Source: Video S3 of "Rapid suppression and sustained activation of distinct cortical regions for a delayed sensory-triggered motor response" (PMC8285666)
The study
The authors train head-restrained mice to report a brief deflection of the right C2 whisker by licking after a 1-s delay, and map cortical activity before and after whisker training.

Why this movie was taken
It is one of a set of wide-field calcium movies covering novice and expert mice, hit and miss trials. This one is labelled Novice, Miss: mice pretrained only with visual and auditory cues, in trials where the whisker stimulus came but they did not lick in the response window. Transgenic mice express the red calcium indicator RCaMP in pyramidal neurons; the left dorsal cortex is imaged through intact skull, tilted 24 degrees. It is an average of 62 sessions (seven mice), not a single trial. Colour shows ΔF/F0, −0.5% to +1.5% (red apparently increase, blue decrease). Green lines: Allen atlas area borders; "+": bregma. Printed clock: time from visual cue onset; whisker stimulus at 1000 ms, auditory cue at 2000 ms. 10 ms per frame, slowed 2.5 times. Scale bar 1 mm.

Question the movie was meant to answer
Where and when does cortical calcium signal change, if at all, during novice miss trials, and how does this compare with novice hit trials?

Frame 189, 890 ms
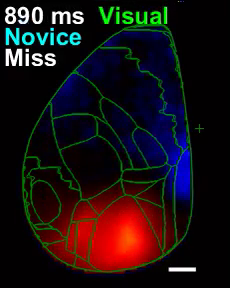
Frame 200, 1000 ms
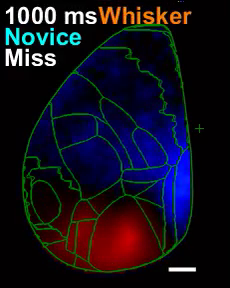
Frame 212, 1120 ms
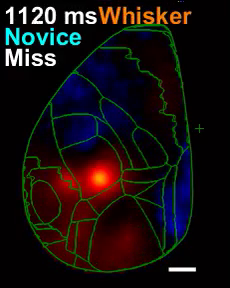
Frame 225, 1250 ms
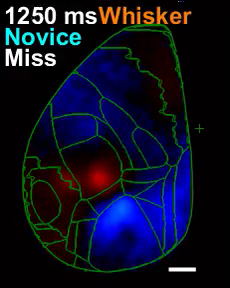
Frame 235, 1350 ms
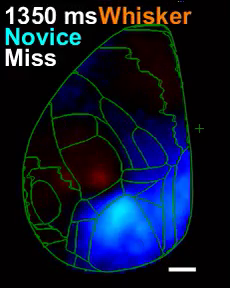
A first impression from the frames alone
The untrained whisker stimulus is followed by a brief dip across orofacial and lateral frontal cortex, before any whisker training and without a lick. Seen: mouth, nose and lateral frontal cortex are near reference to slightly negative at 1060 ms. They are clearly more negative at 1120-1170 ms, while the barrel focus is strong and medial frontal cortex is faintly positive. They lighten by 1250-1290 ms and are near reference by about 1400 ms. The notes set this aside as within drift (about 0.1%), but it is locked to the stimulus in time and opposite in sign to medial frontal cortex. Inference: it could be an innate sensory-evoked suppression of orofacial cortex that training could later strengthen. A slow fluctuation or the tail of the earlier post-cue decline could also explain it.

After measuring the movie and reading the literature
Weak mouth-cortex dip after whisker touch before training
Before dedicated whisker training, a whisker flick is followed, in averages from seven mice, by a small, short fall in signal over mouth and lateral frontal cortex, a faint version of the strong fall seen after training, which the paper's own figures already plot although its text stresses only the trained form.

Two tests that would settle this cannot be run on these files: a whisker-minus-no-whisker time course in novices, and a bootstrap across mice. What follows rests on four grand averages from the same seven mice.

When a mouse without whisker training has a whisker flicked and does not lick, nose, mouth and lateral frontal cortex rise slightly, then drop by about 0.03-0.07% ΔF/F0 at 160-210 ms and recover by about 300 ms, while barrel and medial frontal cortex rise. The first reader's description holds, except that mouth and lateral motor cortex are lowest near 250 ms.

Size alone does not prove it. The drop equals the largest same-lag baseline change, the decline after the visual cue is larger, and extrapolating that decline leaves no undershoot in either novice average, although the same method finds the expert dips. Shape and place are stronger. A drift-cancelling V-shape exceeds all its comparison windows in 4 of 4 averages. The novice-miss map matches expert-hit suppression with r = 0.92 without barrel cortex, against at most 0.72 in comparison windows; novice hit gives 0.95 and expert miss 0.96. Inside the suppressed zone the match is weaker (0.68 and 0.54 in novices). Two stills of no-whisker novice trials show a posterior-medial decline but no such patch.

The best reading, about 70%, is a weak whisker-evoked reduction already present before dedicated whisker training and larger after it: -0.02 to -0.04 in novices, -0.11 in expert misses, -0.26 in expert hits. Drift plus a brief positive response remains the main rival. Inhibition is untested. 'Innate' is not supported: these mice had learned to hold their licks and were imaged in the final task design. Blood-volume controls are reassuring but not from novices.

The paper already plots it. Fig S2B shows these miss averages with the blue patch. Figs 4A and 5A show it faintly in novice hits. Fig S4E shows novice-miss tjM1 firing dipping after the whisker, different from hits in that bin, and Fig S6C shows a brief band in novice hits. Against it, the paper's novice-hit tjM1 calcium trace is flat, and the nearest other paper, PMC9187120, finds a mean novice response of 0.0 Hz in regular-spiking tjM1 units. The text calls the suppression selective to expert hits and acquired, yet 'enhanced' by learning. Fig 6A, a later window of novice hits, was not opened.

What is left is small: training may amplify an existing orofacial map rather than build one. Testing that needs session-level data and mice never rewarded for licking after a whisker stimulus.

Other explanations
1. Post-visual decline or slow fluctuation, with a brief positive response riding on it. For: explains the net level at 1180 ms fully; novice miss has the noisiest baseline (SD 0.024, novice hit 0.010). Against: V-shape, map match, the same pattern in novice hit, and the two no-whisker stills. About 20-25% as the full account; it certainly contributes to the size.
2. Blood-volume signal. For: no correction in the movie. Against: no detectable wS1 change to the 10-ms stimulus in 3 tdTomato mice, and no matching tjM1 dip in expert tdTomato data (Fig S3). No novice tdTomato data seen. About 5%.
3. The fall looks larger because of the early blip (light spread or brief excitation). For: nose +0.058 at 1060-1090 ms. Against: the trace then goes below the pre-whisker level in both novice averages. Partial contributor.
4. Learned in the novice sessions or from lick-withholding pretraining. Fits all data; cannot be separated from 'innate' here.
5. Changed orofacial movement. Average jaw and tongue speeds are nearly flat at that time (Fig S1C, electrophysiology mice). Unlikely, not tested in the imaged novice miss trials.

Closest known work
PMC8285666 (source, opened): the same suppression, strong in expert hits; the faint novice form is plotted, not described.
PMC9187120 (opened): nearest other paper; same recordings by cell type. tjM1 at 40-90 ms after the whisker: RS novice 0.0 (271 units, 8 mice) versus expert -0.6 Hz; FS novice -0.2 versus expert -1.5 Hz. Same: larger with training. Differs: no mean novice RS effect, and novice misses not treated in the passages read.
PMC13313688 (opened in part): wide-field whisker responses across rewarded and unrewarded contexts in expert mice; no naive orofacial dip in the passages read.
PMC6859494 and PMC7142160 (abstract openings only): tjM1 in a whisker-lick task; early-trial suppression of association areas. Neither opening mentions this dip.
Left as new: only the explicit statement that the novice-miss map resembles expert suppression (r 0.92).

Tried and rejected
Raw dip amplitude as proof: rejected, since it equals the baseline extreme and is below post-visual drift. Linear extrapolation: no undershoot in either novice average (-0.002 and +0.008 at 1180 ms), though it recovers the expert-hit dip (-0.243) and expert-miss dip (-0.085), so the method works and counts against a large novice effect. Projection on the expert pattern: dropped, because mean removal lets barrel and medial increases in. Core minus surround: secondary only, for the same kind of reason. A link between dip size and not licking: dropped, since the calcium hit-miss difference is not significant in Fig S2B. mmc6 and mmc7 (unit maps of hit trials) not analysed.

